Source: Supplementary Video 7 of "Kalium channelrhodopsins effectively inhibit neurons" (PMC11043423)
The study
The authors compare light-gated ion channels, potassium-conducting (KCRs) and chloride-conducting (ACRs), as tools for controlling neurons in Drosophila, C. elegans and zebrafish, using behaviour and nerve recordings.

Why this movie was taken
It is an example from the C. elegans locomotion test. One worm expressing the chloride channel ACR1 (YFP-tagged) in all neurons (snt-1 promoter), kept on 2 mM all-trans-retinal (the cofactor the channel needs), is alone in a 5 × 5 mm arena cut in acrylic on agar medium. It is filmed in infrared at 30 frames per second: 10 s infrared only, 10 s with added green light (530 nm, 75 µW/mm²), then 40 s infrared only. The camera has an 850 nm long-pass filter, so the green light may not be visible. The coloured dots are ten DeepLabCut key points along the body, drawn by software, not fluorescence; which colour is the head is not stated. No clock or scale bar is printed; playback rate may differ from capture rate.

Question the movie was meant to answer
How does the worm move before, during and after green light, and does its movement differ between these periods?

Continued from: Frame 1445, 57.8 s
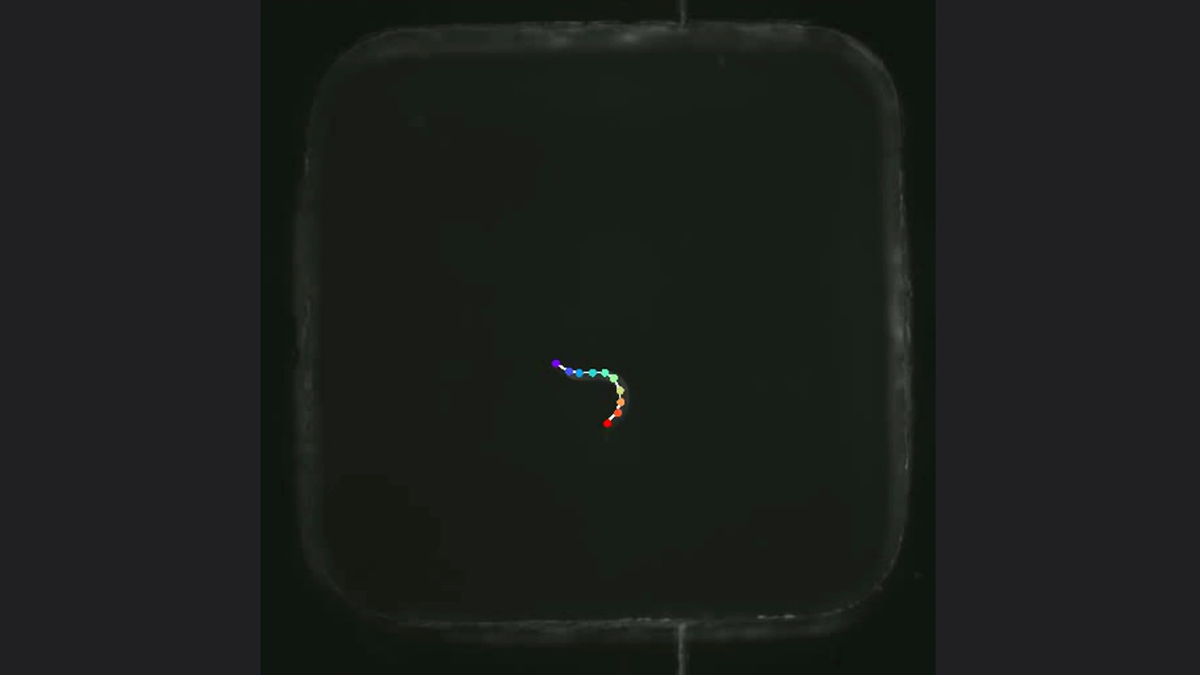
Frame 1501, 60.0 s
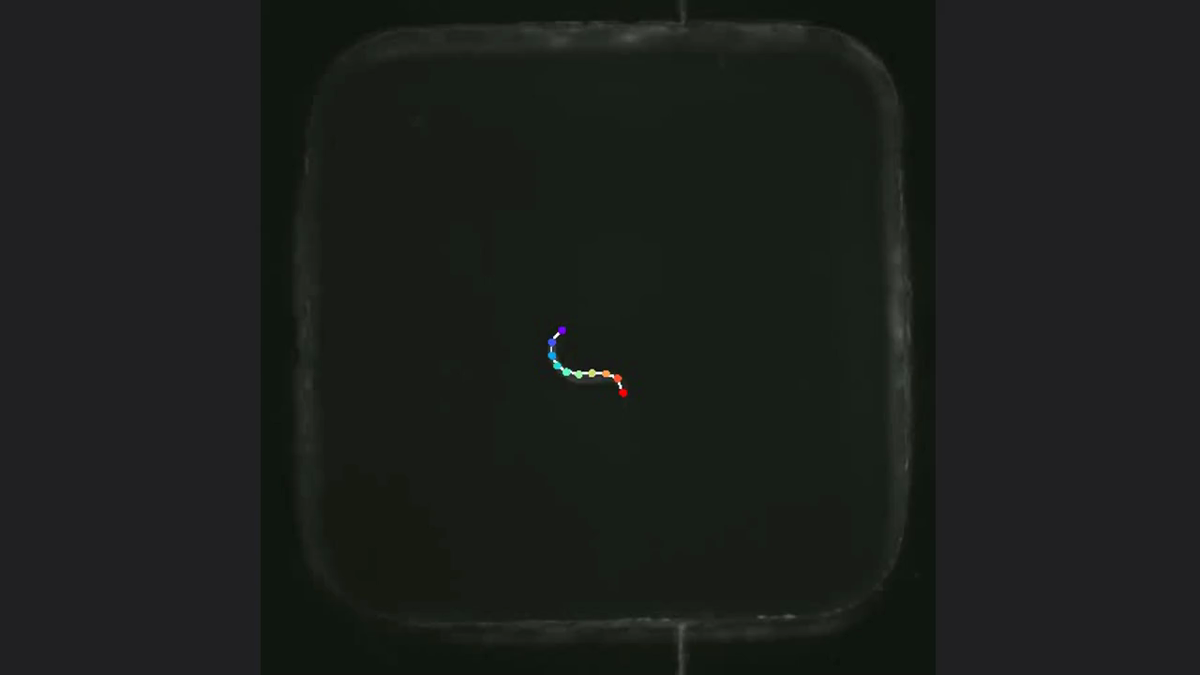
The worm ends the recording with its fastest crawling so far, so its motor circuit is clearly functional 40 s after light-off. The lull at 57.8 s was brief: from about 58.5 s the leading tip turns further to the new side and hooks by 59.6 s, forming a full front bend. Meanwhile the older bend stays nearly fixed on the agar as the body slides through it toward its last segment. Head motor neurons are probably alternating in step with the rearward B-type wave.

Both ends travel about 0.28 mm, so this is whole-body movement at over four times the baseline average pace, fastest between 58.5 and 59.6 s.

Overall, the worm crawled intermittently before light, had nearly stopped by about 8 s, and stayed almost still through the light and for about 8 s after it. It then recovered gradually, with robust waves only from about 43 s. This fits reversible ACR1 inhibition with slow network recovery. Because the slowing began before the light, a spontaneous quiet spell followed by an active bout remains possible without control animals.

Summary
The worm crawls when head motor neurons start bends that B-type motor neurons and stretch feedback probably carry rearward, so the body slides through bends fixed on the agar. Before light, this circuit ran intermittently: the trailing end covered about 0.28 mm, almost all of it before 8 s, and then paused. During green light (10–20 s), ACR1 should have passed chloride and shunted neurons throughout the nervous system. The worm kept its bends and crept forward only about 0.07 mm, so crawling was nearly absent. It stayed nearly still until about 28 s, its head drifting to one side. Head alternation returned between 28.9 and 34 s, although one front bend flattened out near 41 s instead of travelling rearward. Complete waves appeared from about 43 s. Crawling then exceeded baseline pace, with brief lulls, and was fastest at 58.5–59.6 s. Reversible ACR1 inhibition with slow network recovery would produce this sequence, but so could a spontaneous quiet spell followed by an active bout.

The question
Yes, movement differed between periods. The worm crawled intermittently before light, averaging about 0.03 mm/s at its trailing end. It averaged roughly a quarter of that during light and stayed low until about 28 s. Recovery was gradual, with coordinated forward waves from about 43 s and over four times baseline pace in the last 2 s.

The movie answers clearly how this worm moved, but only partly whether light caused the change. The trailing end had almost stopped by about 8 s, so the slowing began before the light; what is new is that the stillness lasted far longer than the roughly 2 s baseline pauses. No retinal-free or non-expressing control is shown. The paper's companion worms with potassium channels under the same protocol do not settle it: one (KCR1-ET) was also nearly still before and during light and resumed only after about 30 s, and the other (KCR1-GS) set off tail-first within about 3 s of light-off, then lay still from about 28 s to the end without light. Long quiet spells can therefore occur in this assay outside the light, although that worm too had been illuminated. In an earlier study, green light at about 1 µW/mm² paralysed worms carrying GtACR1 in all neurons, but only with retinal (PMC6536681), so inhibition at 75 µW/mm² is expected.

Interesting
1. Recovery outlasted the light by 9–23 s, whereas worms with GtACR1 in all neurons resumed crawling within 1 s in the earlier study (PMC6536681). Loaded chloride or slow restoration of network activity after a long, bright exposure could explain this, as could spontaneous quiescence. The lag is clear; its cause is uncertain. Varying light duration and intensity and imaging neuronal chloride or calcium, with retinal-free controls, would test it.

2. The body kept its bends and did not clearly lengthen under light: its key-point length stayed near 0.95 mm, within about 2%, against the roughly 5% lengthening reported for GtACR1 worms (PMC6536681). Incomplete silencing, passive body mechanics or muscle's own activity could hold this posture. I am fairly sure of the posture, less so of the length, because the key points miss part of the tail. Muscle calcium imaging, whole-outline length measurements and a light-dose series would help.

3. Head swings resumed before reliable body waves, and later crawling exceeded baseline. Head circuits may recover earlier than head-to-body coupling, followed by post-inhibitory facilitation. Confidence is low, because a steering turn and a spontaneous bout could look the same. Repeated trials in many worms, with ACR1 restricted to head or B-type neurons, would test both ideas.

